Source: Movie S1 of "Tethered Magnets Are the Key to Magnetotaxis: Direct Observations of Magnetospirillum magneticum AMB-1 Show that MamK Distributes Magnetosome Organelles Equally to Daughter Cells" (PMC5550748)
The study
The authors film living magnetotactic bacteria for many hours to follow GFP-labelled magnetosomes (magnetic organelles) and to test what the actin-like protein MamK does to them.

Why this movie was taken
It is a control for the imaging method. AMB-1 cells from a growing culture were attached to a poly-L-lysine-coated coverslip, covered with a gellan gum pad and kept in a closed chamber filled with fresh medium for microaerobic conditions. In the study's time-lapse method, cells get a short 488-nm exposure (300 ms) and a bright-field exposure (100 ms) every minute. The frames shown are a single greyscale panel that appears to be bright-field, with no fluorescence visible. The caption does not name the strain or say whether these cells carry a GFP fusion. Frames are stated to be 1 min apart, though only about half are distinct. The printed clock, in hours, runs from 0.001 to 16.001. Scale bar 10 µm.

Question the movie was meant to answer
How do the cells behave over many hours under the imaging conditions, and does the procedure affect them?

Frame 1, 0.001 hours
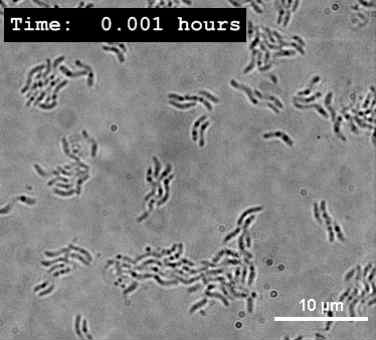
These are *Magnetospirillum magneticum* AMB-1 cells, slender, gently curved spirilla that normally swim with polar flagella and prefer low oxygen. Inside each, magnetosomes (membrane-bounded magnetite crystals) form a chain along the cell's long axis, and filaments of the actin-like MamK are known to help organise it. When the cell divides, the chain must be split between two daughters, so following it requires cells that keep elongating and dividing while being imaged. This control asks whether they do so for 16 hours in the chamber, where light damage, oxygen, nutrient depletion or confinement under the pad could each slow or stop growth.

At the start, the cells look intact, mostly about 2–4 µm long, without obvious swelling or long filaments. Many lie side by side or end to end in small groups separated by open space. These are probably sisters and their descendants that grew in place before the clock began, although clumping during attachment could look the same. Bent end-to-end pairs may be late in division, but one frame cannot show growth. The dark intracellular spots are probably storage granules such as polyhydroxybutyrate or polyphosphate; bright-field does not resolve individual magnetosomes, so only cell growth and form can be judged here.

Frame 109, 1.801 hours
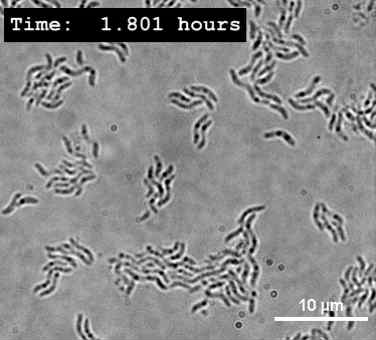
The cells keep growing under the pad, and their slow elongation pushes the groups outward and rearranges them. One chain of about three cells lengthens from roughly 6 to 8 µm, partly perhaps by sliding, while isolated pairs lengthen only slightly. Gradual growth fits a slow-growing magnetotactic bacterium, in which 1.8 hours is probably less than one generation.

The clearest changes are mechanical. In a small isolated group, cells lying end to end slip into a compact side-by-side bundle by about 0.6 hours, then barely move. At the far-left edge, two joined cells also come to overlap at their ends by then. Growth against surface adhesion probably stores strain, released when the poles of separated sisters slip past each other. This supports division as the source of some end-to-end pairs, though the septum itself is unresolved. The isolated bent pair stays joined.

No obvious swelling, lysis or filamentation appears, so no early damage is evident, but without unexposed cells a modest slowing could be missed.

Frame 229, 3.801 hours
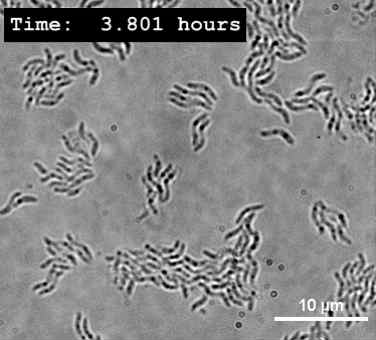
The cells are still growing, and contacts strained by that growth begin to snap. Beside the upper-right colony, the outermost cell of the single file is held to the next cell only by a thin, pale neck by 3.2 hours, while a cell from the neighbouring colony rests against its side. Between 3.60 and 3.63 hours both contacts give way: the neighbour swings round to lie parallel to its own colony's cells, and the outer cell is left free. The neck is probably the last link between sisters, since that file was continuous at the start. The cell that swung was a neighbour pushed into contact as the colony grew, not a sister. Septation was probably finished earlier, though bright-field cannot show when the cytoplasm was sealed.

Crowding adds to this strain. In the large lower colony, long continuous files give way to shorter, offset cells, which fits division plus buckling. The small group near the centre slides into a more parallel stack. A short cell beside the upper-left cluster lengthens until it touches its neighbour, though part of that gain could be a tilted cell settling flat.

The isolated bent pair lengthens by about 10% and stays joined, so progress toward separation varies between cells. Growth remains slow, without obvious lysis or filamentation.

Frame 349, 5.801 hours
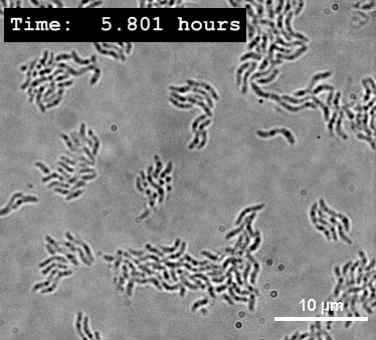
The cells keep dividing, but some are abruptly lost from the surface layer. In the central group, a long curved cell, or sister pair, gives way between 3.90 and 3.93 hours to two round spots about 1 µm apart, which persist. Beside the upper-right colony, three cells change together between 4.10 and 4.13 hours. The free cell drops to a pale outline and disappears by about 4.5 hours; a curved cell of the file is replaced by one compact dark body where its end had been; and the file's lower cell thins and fades over the next half hour or so. Shared timing suggests a strained contact snapped, tipping cells upright or lifting them out of focus. A pale outline fading in place, with a dark body left behind, would also fit lysis releasing a storage granule, so death cannot be excluded even though no cell swells first.

Below the upper-central group, two long cells become about four. Pale waists appear near mid-cell by about 4.3 hours and the halves are offset by 4.9 hours, which fits binary fission followed by slippage of the new poles. The small group at the right also shows more, staggered cells.

Footprints grow unevenly: by about 10–20% in the small upper-central, right and lower-left groups, by only a few per cent in the large colony, and not at all in the central group. The isolated bent pair still holds together.

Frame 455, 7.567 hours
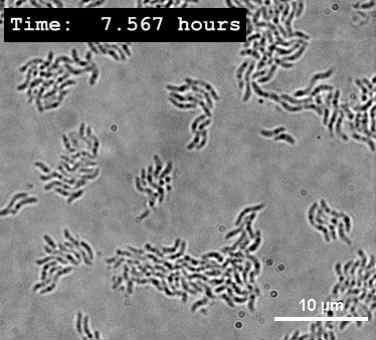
The last sisters of the isolated bent pair finally separate, so cells can still complete division after six hours in the chamber. The hinge between them sharpens slightly by 6.1 hours and they are still joined at 6.13. By 6.17 hours the new poles have slipped past each other, leaving two cells of about 2.8 and 2.3 µm overlapping side by side, and they then barely move. Hours of slow bending followed by release within two minutes fit a last envelope link giving way under strain. In the related *M. gryphiswaldense*, the magnetosome chain is cleaved by a septum that constricts from one side [PMC5059902]; such one-sided constriction may contribute to the bend here, but growth against adhesion could look the same.

In the upper-left cluster, some dark spots join into rod outlines, which fits cells tilting, though focus could contribute. In the upper-right chain, cells swing into a more parallel stack.

Colony footprints expand by only about 5%, with no obvious lysis in this interval. Division continues, but growth is slow, and a light-induced delay cannot be excluded.

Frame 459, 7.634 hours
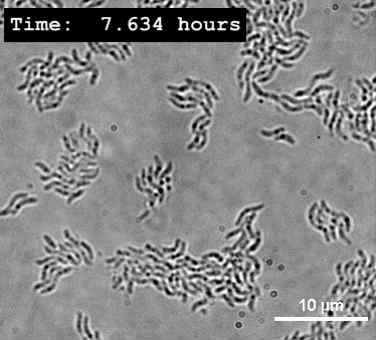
The cells did not visibly change over these four minutes: none separates, slips, detaches or lyses. That is what slow growth predicts. If a generation takes roughly six to eight hours (a guess from the pace so far), a 3 µm cell would lengthen by only about 0.02–0.03 µm in this time, less than can be resolved here. The stillness therefore says nothing about whether growth has stopped.

It does show how firmly the cells are held. The recently parted sisters stay overlapped rather than swimming apart, so surface adhesion and the pad probably restrain them even if their flagella still work. The dark spots in the central group also keep their positions, which fits cells wedged upright by their neighbours, although rounded cells would look equally still. The earlier rearrangements thus look like occasional releases of strain built up by slow growth, rather than continuous motility.

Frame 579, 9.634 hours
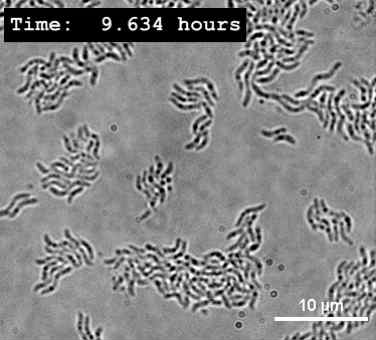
The cells go on growing slowly, and packed neighbours keep realigning as they lengthen. In the small group at the right, the inner cells shuffle into a more parallel stack by about 8.6 hours; a second pole then projects beside the first at its upper edge. Cells in the upper-central group also swing into a tighter fan. Curved rods pressed together tend to align this way, since it relieves crowding. At the upper-right chain, the outermost cell reaches farther into open space, through elongation, pushing from behind, or both.

The recently separated sisters have lengthened by only about 5%, near the measurement limit. My six-to-eight-hour generation guess would predict roughly 20%, so it is too short for these two cells. They may be lagging after division, or light, oxygen or nutrients may be limiting them; the group at lower left also hardly changes. The central group's dark spots persist, still fitting upright cells. No clear lysis or filamentation appears, but survival here does not prove an unperturbed growth rate.

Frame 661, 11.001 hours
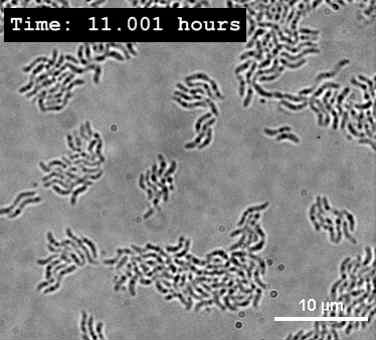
The cells are still completing division after nearly ten hours. At the left tip of the upper-right colony, a long cell of about 4.5–5 µm stays continuous until 9.90 hours. A pale waist shows near its middle at 9.93 and is open by 10.0, leaving two offset cells of roughly half its length, which then hold their positions. Its curved neighbour also kinks and appears to split. Roughly equal halves fit mid-cell binary fission, with strain probably snapping the last envelope link, as for the isolated pair earlier.

Somewhat later, cells at that colony's right edge swing outward into parallel, staggered rods, and the upper-left cluster resolves into longer aligned files. In the neighbouring chain, the lowest cells pivot and the comb of cells closes up. Release at one junction may let others relax, though the link is a guess.

The isolated sisters lengthen by less than a tenth, so growth and division remain uneven between cells. After about 10.3 hours all the groups also begin to creep together in one direction, by about 0.3 µm, while dark bodies on the surface stay where they were. No obvious lysis or filamentation appears, but a slowed rate remains possible.

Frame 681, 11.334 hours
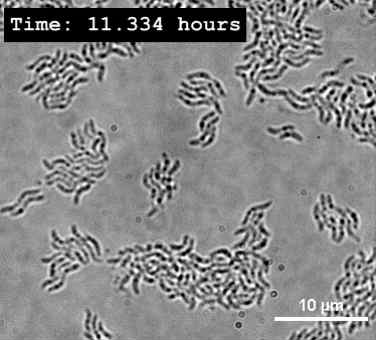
All the cell groups slide together, by about 0.4 µm in these 20 minutes and faster toward the end. This is probably not stage drift. The dark bodies left near the central group and the upper-right colony when cells vanished at about four hours stay fixed while living cells move past them, so the cells are slipping relative to material stuck on the coverslip. A creeping or shrinking gellan pad that carries the cells is the likeliest cause; swimming would not move every group the same way. Poly-L-lysine therefore holds the cells only weakly here.

Local slippage is superimposed. Where the single file of cells joins the upper-right chain, two overlapping cells slide gradually past each other, so the lower one comes to lie nearly flush with the end of the file. Within the neighbouring colony, a few packed cells then bend and realign near the end. Growth in the interior, or shear from the common slide, could push on these junctions.

In the outgrowth above the large lower colony, a curved file kinks into two segments with a clearer gap, possibly late sister separation, although hinging of already divided cells would look alike.

The isolated sisters barely change, and no cell visibly swells or lyses. The interval is too short to judge growth rate.

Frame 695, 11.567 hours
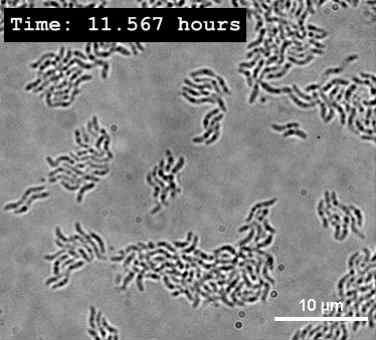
The cells continue to be carried along together, about 0.5 µm in 14 minutes, and mainly jostle locally; I see no clear new separation or loss. The isolated sisters and most other cells keep their lengths and neighbours as their groups slide over the coverslip.

In the central group, two of the dark spots behave differently. One, present since about 3.93 hours, stays fixed to the surface while the cells move past it, so it changes spacing and merges with passing outlines. It could be a body left by a lost cell or a cell anchored by one pole. The other, at the side facing the open centre of the field, travels with the group, as expected of a cell held upright among its neighbours. In the outgrowth above the large lower colony, the cells beneath the kinked file also look more spot-like, which probably reflects tilting under crowding. The file's two segments stay close together, so its kink remains ambiguous between division and hinging.

Growth is too slow to measure over this interval. The cells show no obvious swelling or lysis, but intact shape alone cannot show an unaffected growth rate.

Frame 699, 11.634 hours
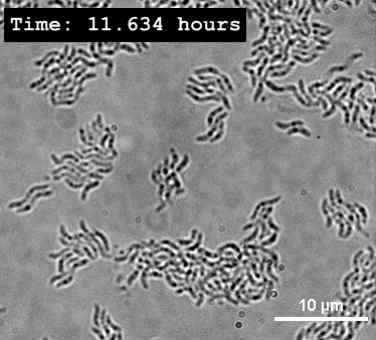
The slide reaches its fastest point, and cells are wrenched at many contacts at once. All groups move about 0.5 µm in four minutes, and every colony deforms more than usual in the same two steps, so a shared pull from the pad, rather than local growth, is the likely trigger. Growth could add only about 0.01–0.02 µm per cell in that time, though earlier growth may have loaded the weakest contacts.

The strongest change is where the single file meets the upper-right colony. The two overlapping cells pivot within about two minutes, become steeper, and the upper one's free pole swings out past the file's end. At the same time, the V-shaped pair just beyond them opens, one cell tucking up toward the colony and the other lying flatter. A failing adhesion or last sister link probably let neighbours turn together; a flagellar push would not act on all colonies at once.

In the central group, the travelling dark spot at the side facing the open field becomes a short rod pointing outward, which supports its being an upright cell now tipping flat. The other spot stays fixed to the surface as cells pass over it. The isolated sisters stay unchanged in length, and no cell visibly lyses.

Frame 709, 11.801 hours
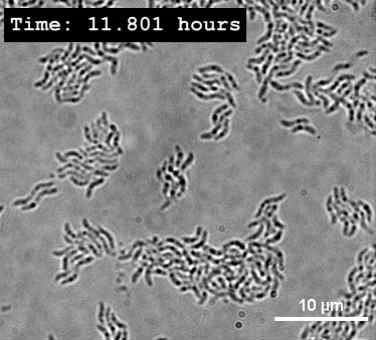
The slide slows but still carries the cells about 0.55 µm in ten minutes, and the central group folds a protruding cell into line with its neighbours. On its right side this cell, or the lower end of a still-hinged sister pair, points outward at 11.634 hours. It begins turning downward by 11.667, lies alongside the group as a curved rod by 11.734, and then mostly holds. The same cell was one of the round spots until about 11.57 hours, so its change to a rod is good evidence that this spot was a cell standing upright. Growth would add only a few hundredths of a micrometre in this time; drag from the moving pad against a surface contact probably tipped and swung it.

The other long-lived spot stays fixed to the coverslip while the group moves across it, so its joining with rod outlines is only overlap and does not show that it is a tilted cell.

In the single file beside the upper-right chain, two neighbouring cells show a clearer pale gap at their overlapping ends; this may be slippage of already separated cells rather than new division. The isolated sisters do not measurably lengthen, and no cell visibly lyses.

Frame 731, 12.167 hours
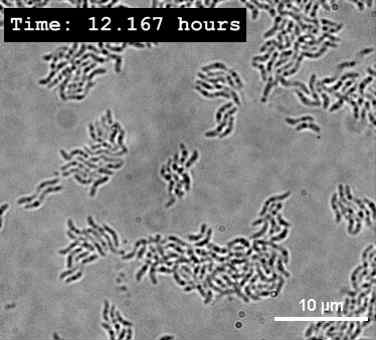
The cells are probably still dividing after twelve hours. In the outgrowth beside the left-hand cluster, one long, bent file of about 4.7 µm is continuous at 11.801 hours. By the end the link between its two halves, each a little over 2 µm, has thinned to a faint grey neck, but they have not clearly parted. Near-equal halves fit mid-cell fission, with growth and the pull of the slide, about 0.5 µm here, straining the last link; hinging of already divided sisters could look similar.

Crowding also keeps reorienting cells. At the lower right corner of the large colony, cells settle more nearly parallel to its edge, and others at the lower tip of the upper-right colony line up into a steeper file. The bright-centred spot now at that lower corner is a ring-shaped particle that has been there since the start; the colony has grown and slid onto it, so it is no sign of cell damage.

The isolated sisters do not measurably lengthen, so division continues unevenly. No clear lysis appears.

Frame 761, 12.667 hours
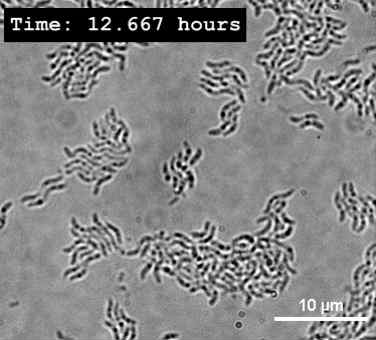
The sisters in the outgrowth beside the left-hand cluster come apart, while crowded cells elsewhere tilt and turn. The faint neck between the outgrowth's two halves gives way to a clear, offset gap by about 12.4 hours, so late separations still occur after twelve hours.

Inside the large lower colony, the right-hand cells read as continuous rods until about 12.3 hours; from about 12.4 hours they break into shorter, overlapping pieces and spots, and by the end one cell at that edge points more outward. Growth probably squeezes packed cells out of the surface plane, which would make footprint an underestimate of growth, although some breaks could be divisions and the continuing slide may add shear.

In the central group, cells on the left spread into clearer separate rods. A small bright spot appears in its lower part at about 12.4 hours and persists; a dark body or upright pole beside it may produce the bright rim, and neighbouring cells keep their form, so lysis is not indicated.

The isolated sisters now measure about 3 µm, against about 2.5 µm just after separation, so they are growing, only slowly. Both look slightly notched near mid-cell, perhaps early constriction, though their curvature and dark granules could mimic it.

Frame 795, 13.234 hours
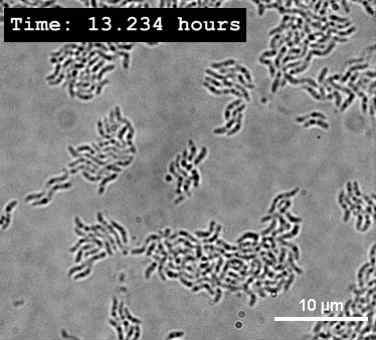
The cells rearrange abruptly in two distant colonies at once. Between 13.17 and 13.20 hours, packed cells in the upper-right chain give way to a pale, round gap with rods curved around it, while in the upper-left cluster the file along the lower margin rounds into an arc. The shared timing points to a common mechanical pull as the groups keep sliding, about 0.5 µm in this interval, acting on cells already loaded by growth. In the upper-right chain, cells may have been pulled apart, lifted or lost; bright-field does not separate these.

At the edge of the central group, a round dark body is uncovered from about 12.8 hours. It sits exactly where a spot has been since about 3.93 hours, and the group is sliding off it, so it is not a cell newly tipped or rounded here. It may be a remnant of the cell that vanished then or a cell anchored by its pole.

In the large lower colony, packed cells progressively curl into nested arcs, probably because their growth is confined by neighbours. At the lower left of the upper-left cluster, a straight protruding file bends into shorter pieces. The isolated sisters keep their mid-cell notches, modestly strengthening the case for a new round of constriction, though their lengths barely change.

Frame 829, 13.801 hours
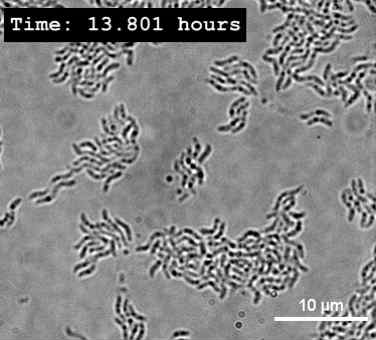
The packed cells keep relieving strain by realigning. In the large lower colony, the nested arcs flatten toward parallel rods, and cells at its lower right line up into longer files. In the neighbouring left-hand group, a file along the lower edge looks more clearly segmented by the end, and an inner cell turns more upright; this could be sister separation or hinging. One cell at the upper-left margin of the long cluster arches outward, probably as growth pushes on its held ends.

The sliding cells leave material behind. The round body beside the central group stands clear of it, fixed to the coverslip, and by about 13.7 hours a second, smaller dark body is exposed below it. Its position was empty until the group moved across it at about 11.6 hours, so it came from the group: a shed granule, a dead cell's remnant, or a cell stuck by one pole. None of these can be told apart here, but the bodies show that a few cells or their contents have been lost.

The isolated sisters barely lengthen, but the upper one now shows a clearer pale gap near mid-cell. That is consistent with a second division, though separation is not yet clear. No cell visibly bursts.

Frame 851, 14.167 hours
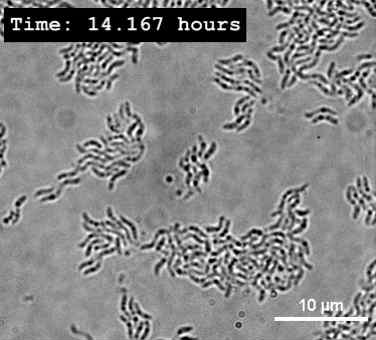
The crowded cells of the large lower colony continue to be pushed out of the surface plane. Around its lower right, packed cells still read mainly as rods until about 13.93 hours. From 14.0 hours several give way to short pieces and dark spots, which persist to the end. Unlike the bodies left fixed on the coverslip beside the central group, these spots travel with the sliding colony, so they are probably cells tilting upright as neighbours growing within a held margin squeeze them. Some of the shortening could be division, which end-on views would hide. The groups slide about 0.55 µm in these 22 minutes, faster than just before, so shear may help trigger the change.

In the upper-left cluster, the protruding cells at the lower left swing into a steeper arc between 14.07 and 14.13 hours. In the central group, dark cells separate around a pale gap, more likely sliding or tilting than new division.

The isolated sisters lengthen slightly at most. The upper one's pale mid-cell gap is less distinct now, so it is weak evidence for a second division; both may still be constricting. No obvious lysis appears, but the growth rate remains uncertain.

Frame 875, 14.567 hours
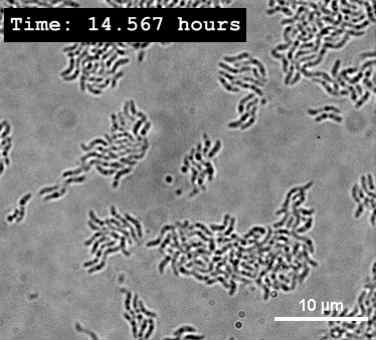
The cells keep yielding to tilting, re-aligning and the common slide, without a clear burst of growth. On the left edge of the central group, a rod gives way to a compact dark spot by 14.367 hours. Between 14.43 and 14.47 hours the spot jumps about 0.4 µm outward, against the direction in which its group is sliding. That fits a cell tipped upright and pulled back by a pole still stuck to the coverslip; rounding is not excluded. The upper-right chain also rearranges in the same two minutes, again pointing to a shared pull.

In the group left of the large colony, cells at the lower edge line up into longer files. The segmentation seen there at 13.801 hours was therefore probably hinging between cells rather than new division. In the tail of the left-hand cluster, the outermost pair remains across a small gap from the next cells, as it was when it came into view, so this is not a new separation.

The isolated sisters do not measurably separate. No obvious lysis appears, so most cells still look intact after 14.5 hours, though a slowed growth rate remains possible.

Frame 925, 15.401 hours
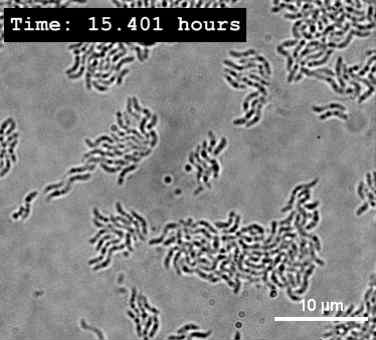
The large lower colony releases accumulated strain, and cells squeezed upright apparently tip back into the surface plane. By 14.7 hours, cells at its lower right curl past the old margin, and by 14.867 they project outward as longer rods. Meanwhile, many short pieces and spots inside that half give way to nested, nearly parallel files, and a cell on the upper edge swings to point outward. The arrangement then largely holds. Growth could not lengthen cells this much in 20 minutes, so yielding adhesion probably let them lie flat and spread. This return to rods supports the tilting interpretation of the spots noted at 14.167 hours.

In the upper-right chain, crosswise cells turn steeper and line up with their neighbours. The spot at the central group's edge stays round and lags behind, covering roughly 0.4 µm while the group slides about 0.6 µm, so it is partly held by the surface; an anchored upright cell and a shed body both remain possible.

The isolated sisters remain unseparated internally and lengthen slightly at most. No obvious lysis appears, but spreading alone cannot establish a normal growth rate.

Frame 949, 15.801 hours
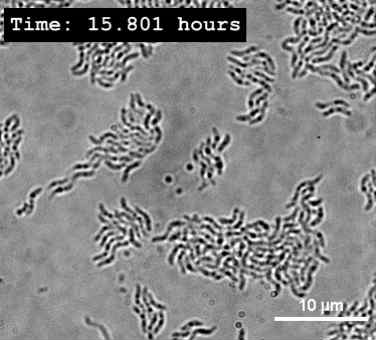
The cells mostly hold the relaxed arrangement reached after the large colony's release, so that spreading was a brief yield rather than the start of steady expansion. Its outward-pointing rods stay flat, and the interior shows only small shifts. Elsewhere contacts still give way singly. In the small right-hand group, the lowest cell, which had pointed outward, turns steep by about 15.7 hours, in line with its neighbours. In the upper-right chain, short pieces near the end of the single file give way to a flat rod continuing it, which fits tilting or sliding more than new division.

The groups still slide, about 0.6 µm in 24 minutes, and the round spot beside the central group moves only about a quarter as far. It is now almost held by the coverslip and is being left behind, like the two bodies exposed earlier; whether it is an anchored upright cell, a dead one or a shed granule is unclear.

The isolated sisters, roughly 3.5–3.8 µm long, keep their mid-cell notches without separating more than nine hours after they parted, so their cycle is much longer than my early guess.

No obvious filamentation appears, but without unexposed cells, slowing by the procedure remains possible.

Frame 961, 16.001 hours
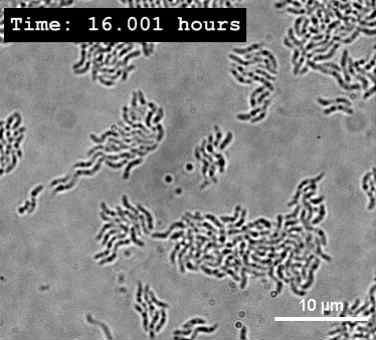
Most cells are still intact and shifting locally at sixteen hours. In the left half of the large lower colony, packed cells realign at about 15.9 hours: a flat rod becomes distinct near the upper edge while one at the lower margin shortens to a dark spot. Both then persist, which fits neighbours tilting in opposite senses under crowding. At the left tip of the upper-right colony, a hooked pair of cells turns steeper by the end.

The isolated sisters remain notched but unseparated. The round spot beside the central group has stopped on the coverslip while the cells slide on. Since it separated from that group's edge, it is probably cell-derived, an anchored cell or a remnant, rather than foreign debris.

Overall, growth continues but is slow and uneven. Since the first hour, most colony footprints have grown by about 50–65%, the small right-hand group had doubled by 11 hours, and the central group has gained less than a tenth; tilting makes these underestimates. Several late separations occurred without filamentation, but a few cells vanished near four hours and some left dark bodies behind. The population therefore tolerates the procedure, with some losses, and its slow cycle cannot be called unaffected without unexposed cells.

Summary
AMB-1 cells under the pad elongate, divide near mid-cell and stay beside their sisters, so colonies grow as strained, packed bundles. At 0.001 hours they are short files and small groups. An isolated bent pair hinges for hours, then parts between 6.13 and 6.17 hours; another long cell separates at about 9.9–10.0 hours and an outgrowth's file by about 12.4 hours. By 4.9 hours a two-cell group below the upper-central cluster has become about four cells. Near 3.9–4.1 hours a few cells abruptly vanish or fade, some leaving round dark bodies. The isolated pair's summed length rises from about 3.7 to 5.2 µm by 7.634 hours and 7.3 µm by 15.4 hours, about one doubling. Until about 10.3 hours rearrangements are local; afterwards all groups slide together over the coverslip, about 7 µm by the end and fastest near 11.6 hours, which wrenches contacts in many colonies at once. The big lower colony releases strain and spreads at 14.6–14.9 hours. Magnetosomes and MamK, whose chains must be shared at these divisions, are not visible here.

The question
The movie answers this partly. Most cells survive, elongate and complete division: compare 0.001 with 7.634 hours, then the separations near 6.15, 10.0 and 12.4 hours. Most footprints grow by about 50–65% from one hour to the end, although the central group barely grows, and no filaments form. That makes strong general toxicity unlikely. It does not show that growth is unaffected. The isolated sisters had not separated again more than nine hours after parting. The related *M. gryphiswaldense* doubles in about 4–4.7 hours [PMC5059902], but that is another species and not these conditions. There are no unexposed cells for comparison, tilting hides growth, and a few cells were lost near four hours by lifting, tipping or lysis. No fluorescence is visible, so the 488-nm dose is assumed from the methods, and magnetosome behaviour is untested.

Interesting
1. Cells grow and divide unevenly. The two-cell group doubled by 4.9 hours, the isolated sisters stayed notched to the end, and the central group hardly grew. This could mean different cell-cycle stages, local oxygen differences, or light damage. I am fairly sure of the variation, not its cause. Track lineages across light doses and oxygen levels, with an FtsZ or membrane label.

2. Sisters bend for hours, then part within two minutes. A last envelope link may fail under strain, perhaps helped by one-sided constriction, known in *M. gryphiswaldense*. Confidence is moderate. Image a membrane dye with labelled magnetosomes, vary adhesion, and use cryo-electron tomography of constricting cells.

3. Living cells slide over the coverslip while round dark bodies stay stuck to it. The sliding pad probably carries the cells. One spot later lay down as a rod, so it was an upright cell; others may be anchored cells, dead remnants or released storage granules. I am confident of the relative motion, less so of what the bodies are. Both tilting and sliding could distort measurements of magnetosome position. Test with fixed surface markers, a membrane-integrity dye and three-dimensional membrane imaging under stiffer and softer pads.

